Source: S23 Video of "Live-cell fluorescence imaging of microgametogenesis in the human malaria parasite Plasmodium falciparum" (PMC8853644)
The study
The authors film live male gametocytes (microgametocytes) of P. falciparum NF54 inside human erythrocytes after triggering male gamete formation with xanthurenic-acid-containing ookinete medium at room temperature, with and without inhibitors.

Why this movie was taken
It is one of two ML10 examples. ML10 inhibits the cyclic-GMP-dependent protein kinase PKG; cells had 10 µM for 3 h at 37 °C before activation and imaging. SiR-tubulin (magenta) labels microtubules, Vybrant DyeCycle Violet (blue) labels DNA (signal proportional to DNA mass), and WGA-488 (green) labels the host erythrocyte membrane. Widefield z-stacks (0.2 µm steps, 100x objective) were deconvolved. The main view is a 3D sectioned rendering in a white bounding box with x, y, z axes; the inset at lower right, marked MIP, is the maximum intensity projection of the same frames. No clock or scale bar is visible in the frames supplied; the time after activation and the frame interval are not known.

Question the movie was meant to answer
Under ML10, what happens over time to the parasite's shape, microtubules and DNA, and to its position relative to the host erythrocyte membrane?

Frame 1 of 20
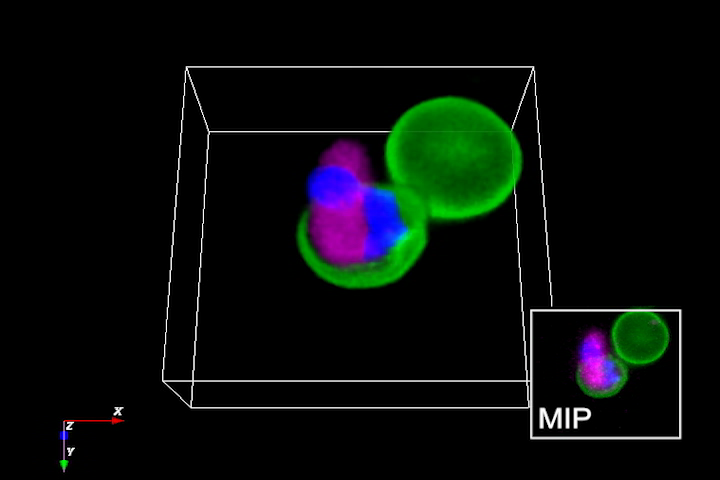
This is a male gametocyte of *P. falciparum* in a human erythrocyte, with an apparently uninfected erythrocyte beside it. In other work the crescent shape is built by microtubules beneath the inner membrane complex, but that array is largely disassembled by stage V (PMC9419145), so the inner membrane complex probably helps hold the mature shape. Xanthurenic acid and cooling act through cGMP and PKG (PMC7145802). PKG inhibitors block rounding up whereas chelating calcium does not, so rounding seems not to depend on the calcium signal needed for exflagellation (PMC3484397). The activated cell replicates its DNA three times, builds axonemes and leaves its host. ML10 blocks PKG, so the movie asks which of these steps can still proceed.

Here the parasite is still elongated, and SiR-tubulin fills its length as a broad mass with no bar-like spindle or resolvable axonemes. WGA-labelled host membrane cups only one end in the section; in the MIP its round outline closes across the parasite's waist, leaving the other end beyond the label. That end may lie outside an opened host, but one view does not establish egress. The DNA dye marks two regions: a compact body on the projecting part, where SiR-tubulin is dimmer, as a nucleus would appear, and an angular patch within the cup. I cannot tell whether the patch is a second DNA mass, a nuclear lobe or non-nuclear dye, so neither replication nor division can be inferred.

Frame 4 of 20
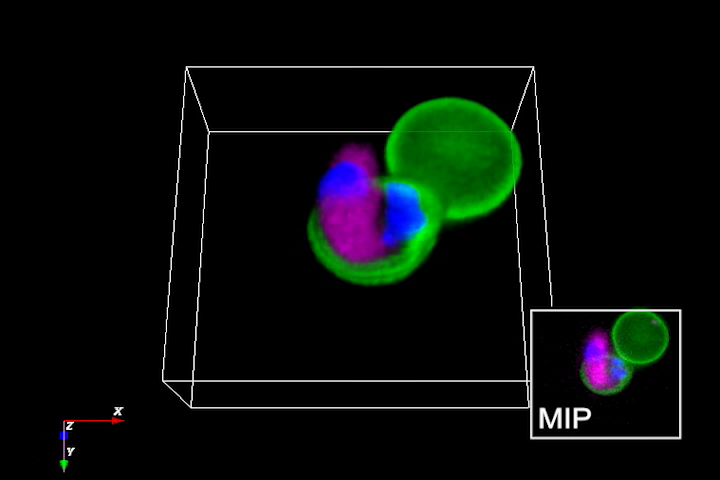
The parasite remains stalled in its elongated form. SiR-tubulin still fills one broad body, with no rounding and no resolvable axonemes, as expected if PKG inhibition is holding the cell before the shape change, though the unknown timing means slow progress can't be excluded. Parasite and host have shifted slightly together, and the host membrane still cups the same end, so the parasite has not moved further out.

The main change is in the dye-positive patch inside the cup: a dark gap now separates it from much of the tubulin-rich body, and it lies against the host membrane. A small tilt of the cell could expose this gap. Even so, it makes the patch less likely to be a lobe of the gametocyte's nucleus. It is more probably dye in the host compartment or, less likely, a second parasite. The compact body on the projecting part is the better candidate nucleus; it shows no clear enlargement or division, so I see no evidence of replication.

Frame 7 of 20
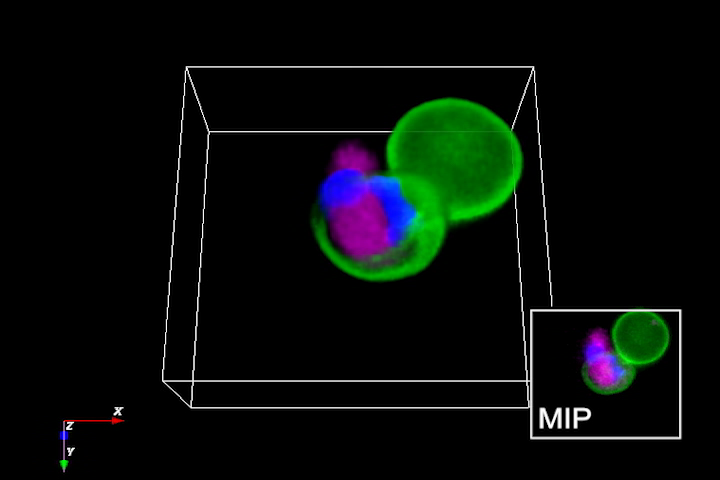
The parasite still shows no completed rounding up: SiR-tubulin spans about the same overall length and forms no bar-like spindle or resolvable axonemes. The main change is a turn, with the parasite's long axis swinging by about 8° in the MIP. In the section a faint WGA-labelled band now crosses the parasite at the compact DNA body, where SiR-tubulin narrows between a rounder portion inside the host cup and a knob outside. The band makes it plausible that the host's edge encircles the cell here. The narrowing could be a real waist at that edge, or the nucleus excluding or hiding tubulin after the turn. The outer end has not advanced, so this is not progress in egress.

The dark gap beside the second dye-positive patch has closed, and the two dye regions now meet in a narrow bridge. My earlier case that the patch is separate from the gametocyte was therefore too strong; a lobed nucleus is possible again, as is dye in the host compartment. Neither region clearly grows or splits, so there is still no evidence of DNA replication.

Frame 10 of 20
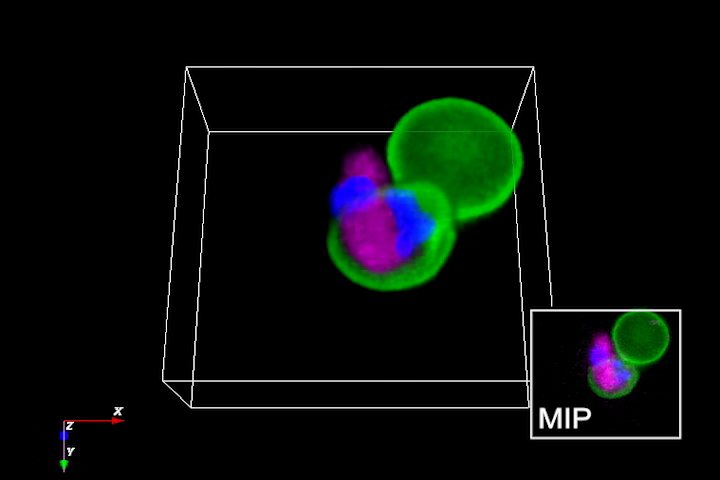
The gametocyte is still arrested in shape, and over this interval it mostly moves with its host as one unit. The parasite and the WGA-labelled cup shift together while the neighbouring erythrocyte stays put, so the parasite is probably still held by its host cell rather than sliding out of it. The tubulin-rich end projects about as far beyond the cup as before, which argues against active egress.

SiR-tubulin now runs more continuously past the compact DNA body, linking the outer knob to the inner portion. This weakens my suggestion of narrowing at the membrane edge and favours a small turn that had put the nucleus in front of the tubulin. No axoneme is resolved.

The two dye regions keep similar sizes and shapes, with a slightly clearer separation that the same turn could explain. The inner patch travels with the parasite and host, but either dye in the host compartment or parasite DNA would do that. There is still no sign of replication, as expected if PKG block stops the programme upstream.

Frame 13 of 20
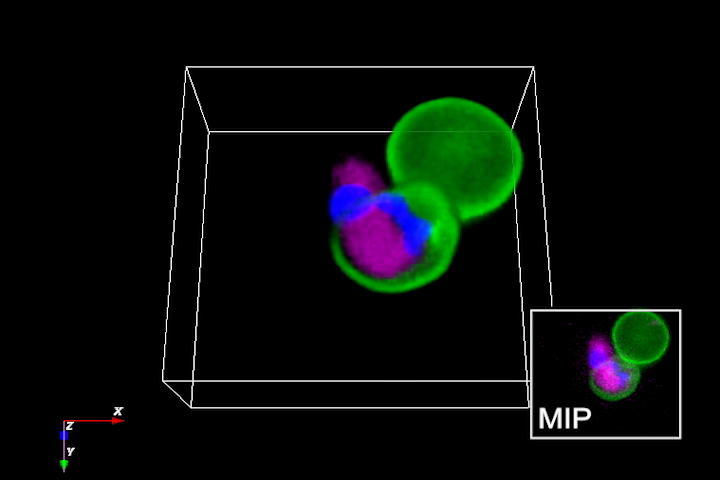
The gametocyte has pivoted slightly within its host without advancing through gametogenesis. Its projecting end swings away from the neighbouring erythrocyte while the WGA-labelled cup shifts a little the other way, so parasite and host no longer move strictly as one unit, as I described last time. Its end-to-end length is about the same and the outer end projects no further, so this looks like passive tilting or slight bending rather than rounding up or egress. SiR-tubulin remains a broad, smooth mass with no resolvable axonemes.

The inner dye-positive patch looks narrower, and a thin dye-positive strip now runs across the parasite to the compact body. This makes one lobed nucleus more plausible, but the tilt could also bring two separate structures into overlap, and dye in the host compartment remains possible. With no clear gain in dye-positive material, the strip is not evidence of replication or division. The stall still fits PKG block.

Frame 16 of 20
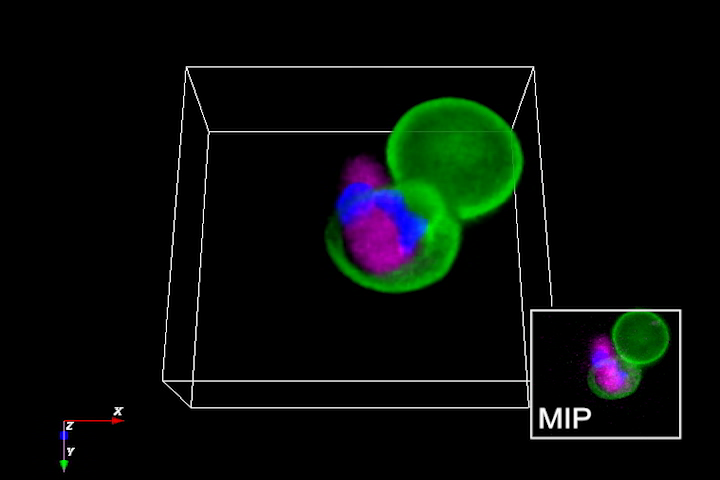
The gametocyte rocks back within its host and still makes no progress toward a gamete. The projecting end and compact DNA body swing back toward the neighbouring erythrocyte, largely undoing the previous tilt, so that pivot was probably passive wobble rather than the start of a directed shape change. End-to-end length is nearly unchanged, and SiR-tubulin stays a smooth mass with no resolvable axonemes.

The host cup now looks broader, with more space between its WGA-labelled membrane and the parasite's sides and inner end. The host may have turned or its flexible membrane relaxed. The outer end reaches no further, so this loosening is not egress.

The two dye regions now join across the parasite through a broader bridge, while the compact body looks flatter. A lobed nucleus gains some support, but overlap after rotation could look the same. Dye-positive material is rearranged in view without clear gain, so replication remains unsupported, consistent with PKG block.

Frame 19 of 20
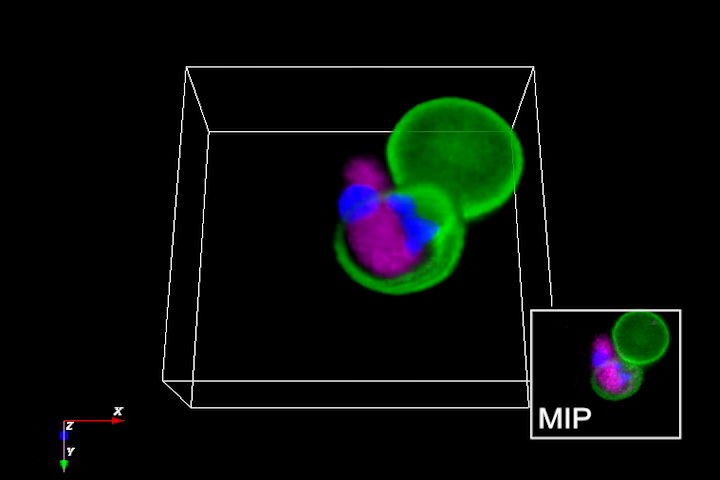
The gametocyte ends the series still elongated and seated in its host cup, turned by about 12° in the MIP from its starting orientation. SiR-tubulin remains a smooth mass with no bar-like spindle or resolvable axonemes, and the outer end projects no further. The cup has narrowed again around the parasite, so the broadening I noted last time was probably reversible flexing or turning of the host rather than membrane breakdown.

The bridge between the two dye regions has opened, with tubulin signal in the gap, and the compact body looks rounder. Because this gap has opened and closed repeatedly, it is better explained by rotation and overlap than by nuclear division, which weakens the support I gave to one lobed nucleus. Dye-positive signal has also fallen by roughly a third since the start. A second ML10-treated cell in the same study fades by a similar amount, so bleaching is more likely than loss of DNA. Replication should instead raise the signal.

Rounding, spindle and axoneme assembly, replication and further egress all fail to appear, consistent with PKG acting upstream of them. One cell without a clock cannot exclude delay or poor viability.

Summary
In other work, xanthurenic acid and cooling act through cGMP and PKG (PMC7145802). PKG inhibitors block rounding up whereas calcium chelation does not, so calcium seems to matter for later steps (PMC3484397). Here ML10 blocks PKG, and the parasite stays elongated from first to last frame, with a smooth SiR-tubulin mass and no bar-like spindle or resolvable axonemes. The file holds only seven distinct time points, each repeated, and no clock. WGA-labelled host membrane surrounds one end while the other projects, no further at the end than at the start.

The parasite and host shift beside a stationary erythrocyte. The parasite turns between frames 4 and 7, tilts more by frame 13 and partly rocks back by 16, ending about 12° from its starting orientation in the MIP. The gap between the two dye-positive regions opens and closes while total dye falls by about a third, so rotation and fading explain the changes better than division.

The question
Partly answered. Shape is clearest: the parasite never rounds up, and its projected length stays within about 6% in the MIP. By contrast, an untreated cell in the same study (S3) shows a bright tubulin bar while still elongated, then becomes round with the bar intact. Neither step occurs here, so the block appears to precede spindle assembly. The second ML10 cell (S24) also stays elongated with no bar. DNA shows no increase or division, but the dye is saturated in places and fades, by a similar amount in S24, so replication is unsupported rather than excluded. The parasite advances no further from the host, although one end lies outside WGA label from frame 1. The arrest fits PKG acting upstream, but so few cells without a clock cannot exclude delay, poor viability or failed activation.

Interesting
First, WGA label is missing around the projecting end throughout, and in the MIP the host outline closes across the parasite's waist. Tight stretching is a poor explanation: WGA brightly outlines both ends of the crescent in S24, and elsewhere it stained erythrocytes deformed by mature gametocytes as strongly as uninfected ones, while gametes that had left their host were unlabelled (PMC4194377). I favour an end lying outside an already open host, with moderate confidence; when and how it opened is unseen. A parasite surface marker with a vacuole-membrane marker, or electron microscopy, would test it.

Second, the angular dye-positive patch stays inside the cup throughout. It is nearly free of SiR-tubulin where it separates in frame 4, and S24 has only one dye mass, in mid-cell. Dye in the host compartment therefore seems likelier than a nuclear lobe, but a second parasite is not excluded. A second DNA dye, a nuclear-envelope marker and unstained controls would help.

Third, the host stays closely apposed to its neighbour while shifting against it. This could be weak adhesion, which WGA itself has been reported to increase (PMC4194377), or simple crowding; viewing angle can mimic contact. Gentle flow or optical tweezers on pairs with and without WGA would separate these.

